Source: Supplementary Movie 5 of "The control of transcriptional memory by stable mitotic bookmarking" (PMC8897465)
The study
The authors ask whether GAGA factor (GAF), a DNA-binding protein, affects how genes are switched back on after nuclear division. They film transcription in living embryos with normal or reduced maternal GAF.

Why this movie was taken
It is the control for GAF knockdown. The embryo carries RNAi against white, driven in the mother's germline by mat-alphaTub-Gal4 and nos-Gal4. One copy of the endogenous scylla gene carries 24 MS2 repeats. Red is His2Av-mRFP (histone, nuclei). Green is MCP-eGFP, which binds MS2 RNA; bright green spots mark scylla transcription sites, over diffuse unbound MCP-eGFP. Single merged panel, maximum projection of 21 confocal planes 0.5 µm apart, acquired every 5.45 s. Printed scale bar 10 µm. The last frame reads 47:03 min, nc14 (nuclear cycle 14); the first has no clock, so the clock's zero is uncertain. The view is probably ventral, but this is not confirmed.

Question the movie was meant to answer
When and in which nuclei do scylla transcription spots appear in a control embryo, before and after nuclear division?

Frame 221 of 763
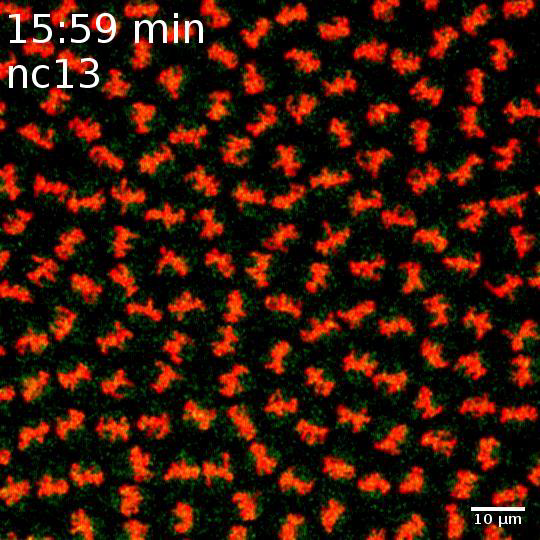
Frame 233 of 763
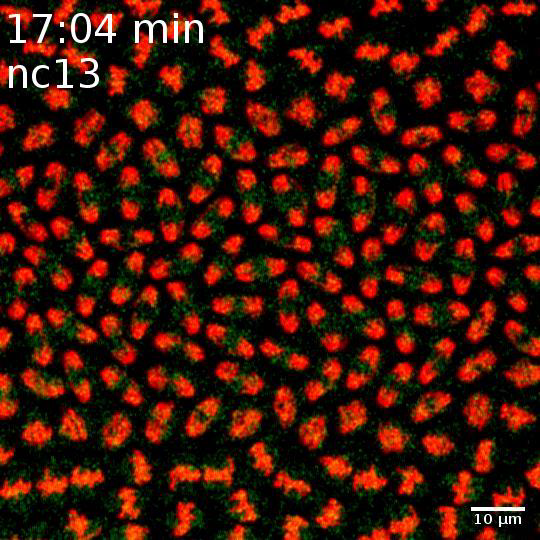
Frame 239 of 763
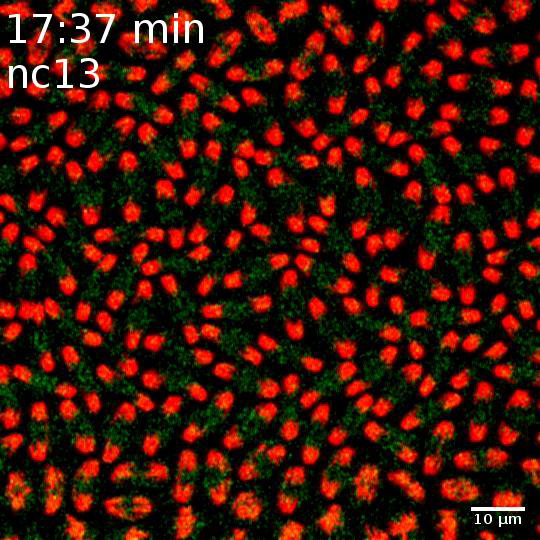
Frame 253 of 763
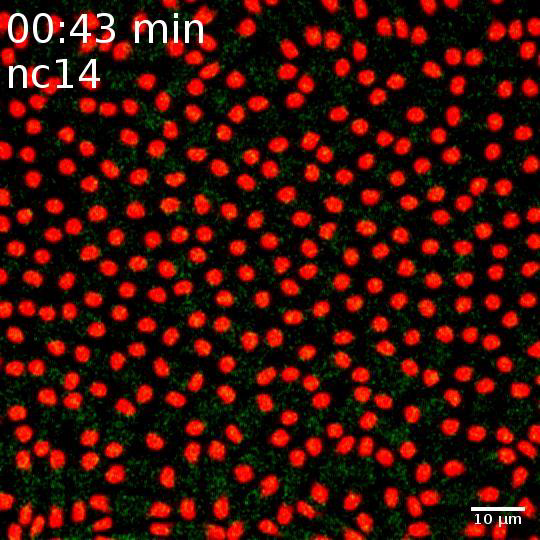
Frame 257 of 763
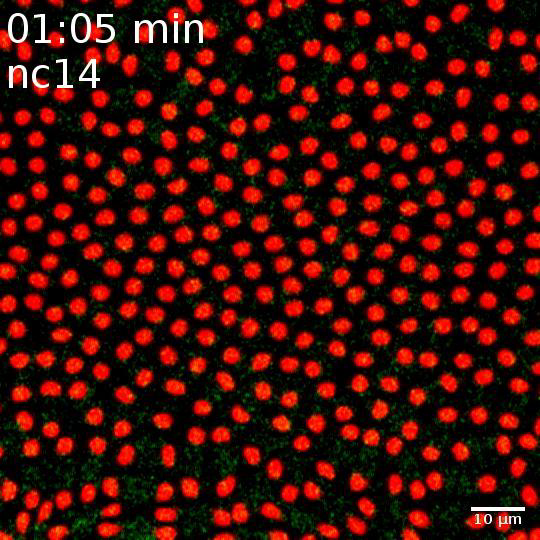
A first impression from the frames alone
The mitotic front runs parallel to the later furrow-like band, so timing may vary around the embryo's circumference. Seen: in the division into nc14, anaphase starts in a broad middle zone and spreads toward two opposite edges, leaving metaphase nuclei there (frames 233 and 239). Note 1 records the same middle-first order one division earlier. The early zone, the direction of the later convergence and the final band share one geometry: zone and band have roughly the same long axis, and spreading and convergence are perpendicular to it. Established: ventral furrows run along the anterior-posterior axis, and mitotic waves in fly embryos are usually described as running along that axis from the poles. Inference: if the band is the ventral furrow, the local front moved from near the ventral midline toward the flanks. This could mean dorsoventral timing differences, or be an effect of mounting, because the line nearest the coverslip has the same geometry (oxygen, compression, light exposure). The band lies off-centre from the early zone, so identity of position is not shown.

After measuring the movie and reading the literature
Fly nuclei divided middle-first, toward both flanks
In one control fly embryo the nuclei in a strip parallel to the later belly furrow divided about a minute before those on either side, but the strip was not on the furrow and neither of the two other usable embryos showed that division order, so a fixed belly-first clock is not established.

What cannot be tested comes first: these files hold no unmounted or rotated embryos, and one embryo per condition, so cause stays open.

The first reader saw nuclei in the middle of the field divide before those at two opposite edges, with the early zone parallel to the later furrow-like band. The pixels bear this out for the last syncytial division. Across 132 of 134 metaphase plates, anaphase starts in a horizontal strip and reaches the top and bottom about 45-55 s later by band medians. Vertical position explains 87% of the variance, horizontal position none. Condensation and nuclear reformation give the same shape, so the offset exists before metaphase. The preceding division shows it only weakly, mixed with a sideways gradient. The final band is horizontal too, and the legend speaks of the gastrulation furrow.

Parallel geometry is real; coincidence of position is not. The furrow forms about 22 um below the early strip, and later drift does not close the gap.

The anaphase order does not repeat in the other two usable embryos. In the wild-type ventral movie it shows no middle-first row pattern in either division; into nc14 it comes from both ends of the furrow axis. Its later nuclear reformation is middle-first, but that marker depends on intensity. Its condensation minimum is off centre, near its probable furrow, which counts against a pure image-centre effect. The dorsal movie is reversed, with the centre last in 3 of 3 markers of this division. The GAF-knockdown embryo is damaged and not counted.

So both simple accounts are weakened. A coverslip effect should make the dorsal centre early, but it is late. A ventral-midline clock should put the strip on the furrow and repeat in the second ventral embryo. Light exposure is unlikely, because side edges should then lag too. I favour the familiar mitotic wave with an embryo-specific origin and direction, here crossing the circumference; that variability is inferred from three embryos.

After anaphase, nuclei flow roughly 10 um toward the early strip and partly return, resembling the published yo-yo motion toward older nuclei. Published motion is mainly along the long axis, with average dorsoventral speed peaking at 0.5 um/min. Movie 3 shows similar inward flow although its anaphase is not middle-first, so flow alone does not prove the front; the dorsal movie does not show it.

The source paper treats these mitoses as synchronous, and I found no report or plot of this front in the text read or in Figs 4 and 5; its supplementary figures were not available. Waves from the poles are long known. What remains is one well-measured embryo with a flankward front.

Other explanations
1. Mounting or coverslip contact line (about 25%). For: the early zone is near image centre in the main movie (y 265) and in Movie 3 decondensation (y 267). Against: the one dorsal embryo is centre LAST in 3 of 3 nc14 markers; Movie 3 anaphase is not middle-first; Movie 3 condensation has its row minimum at y 188, off centre. A quadratic fit also tends to place extrema near the middle. Mounting of the live scylla embryos was not described in the text read.

2. True dorsoventral timing (about 15%). For: ventral middle early in 1 embryo, dorsal centre late in 1, signs as predicted; Movie 3 condensation minimum (y 188) lies near its probable furrow (about y 180 at the end, about y 141 back-traced). Against: in the main movie the strip is about 22 um off the furrow; Movie 3 anaphase lacks the order in 2 of 2 divisions; Movie 3 decondensation minimum is about 90-120 px from its probable furrow. Which of the two end gaps in Movie 3 is the furrow is not certain: if the lower one, the early zone is about 80 px above it, the same side as in the main movie, and the 'opposite sides' argument fails. The dorsal late zone is a patch curved in both axes, as converging polar waves would also give.

3. Light exposure (under 2%): columns explain 0.00 although side edges also border unscanned tissue.

4. Depth or projection (under 2% for anaphase; more possible for decondensation, which uses intensity and is the very marker that repeats in Movie 3).

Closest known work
PMC8641897 (opened, passages read) is nearest. Same: pseudo-synchronous wave, then yo-yo flow toward older nuclei and back. Differs: the wave usually runs from the poles; motion is mainly anterior-posterior; average dorsoventral speed peaks at 0.5 um/min (single nuclei to 1.3), first toward the DORSAL side. Here, in one embryo, nuclei moved about 10 um across the furrow axis in about 2 min.

PMC3813724 (opened, passages read). Same: metaphase and anaphase onsets sweep as one front, followed by displacement. Differs: fronts come from the poles, with motion almost exclusively along the long axis.

PMC3616919 (abstract only): waves initiate at the poles. Deneke 2016 and Vergassola 2018 seen only as citations in PMC6027435, not opened.

LEFT AS NEW: a front running from a strip parallel to the furrow toward both flanks, with matching cross-axis flow, in one embryo. Absence from print is not established; the search was limited.

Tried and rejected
Method failures: a first anaphase detector scored too few plates and was discarded. A first flow estimate was clipped at 4 px per step and saturated after mitosis; the unclipped repeat dropped 7 steps above 10 px in the main movie, so displacements are approximate. The clipped run is used only for slow later drift; furrow positions before frame 283 are imprecise.

Measurements against my reading or the finding: main nc12-13 first fit R2 only 0.34; Movie 3 anaphase row curvature indistinguishable from zero in 2 of 2 divisions; Movie 3 condensation saddle-shaped (rows R2 0.42, minimum y 188); Movie 4 reversed; Movie 4 nc13 decondensation weak (spread 9 s). Movie 6 has positive row curvature (68 s [52,85], minimum y 153), which would count for the finding, but only 103 of 141 plates survived filtering and the embryo is damaged. Flow in Movie 4 is noisy.

Limits: overlay, label and scale-bar areas were excluded, thinning the top rows of Movies 3 and 4. Movie 3's furrow is probable, not certain. Its pixel size is also uncertain, so its distances are in px. No light-sheet or rotated embryos are available.

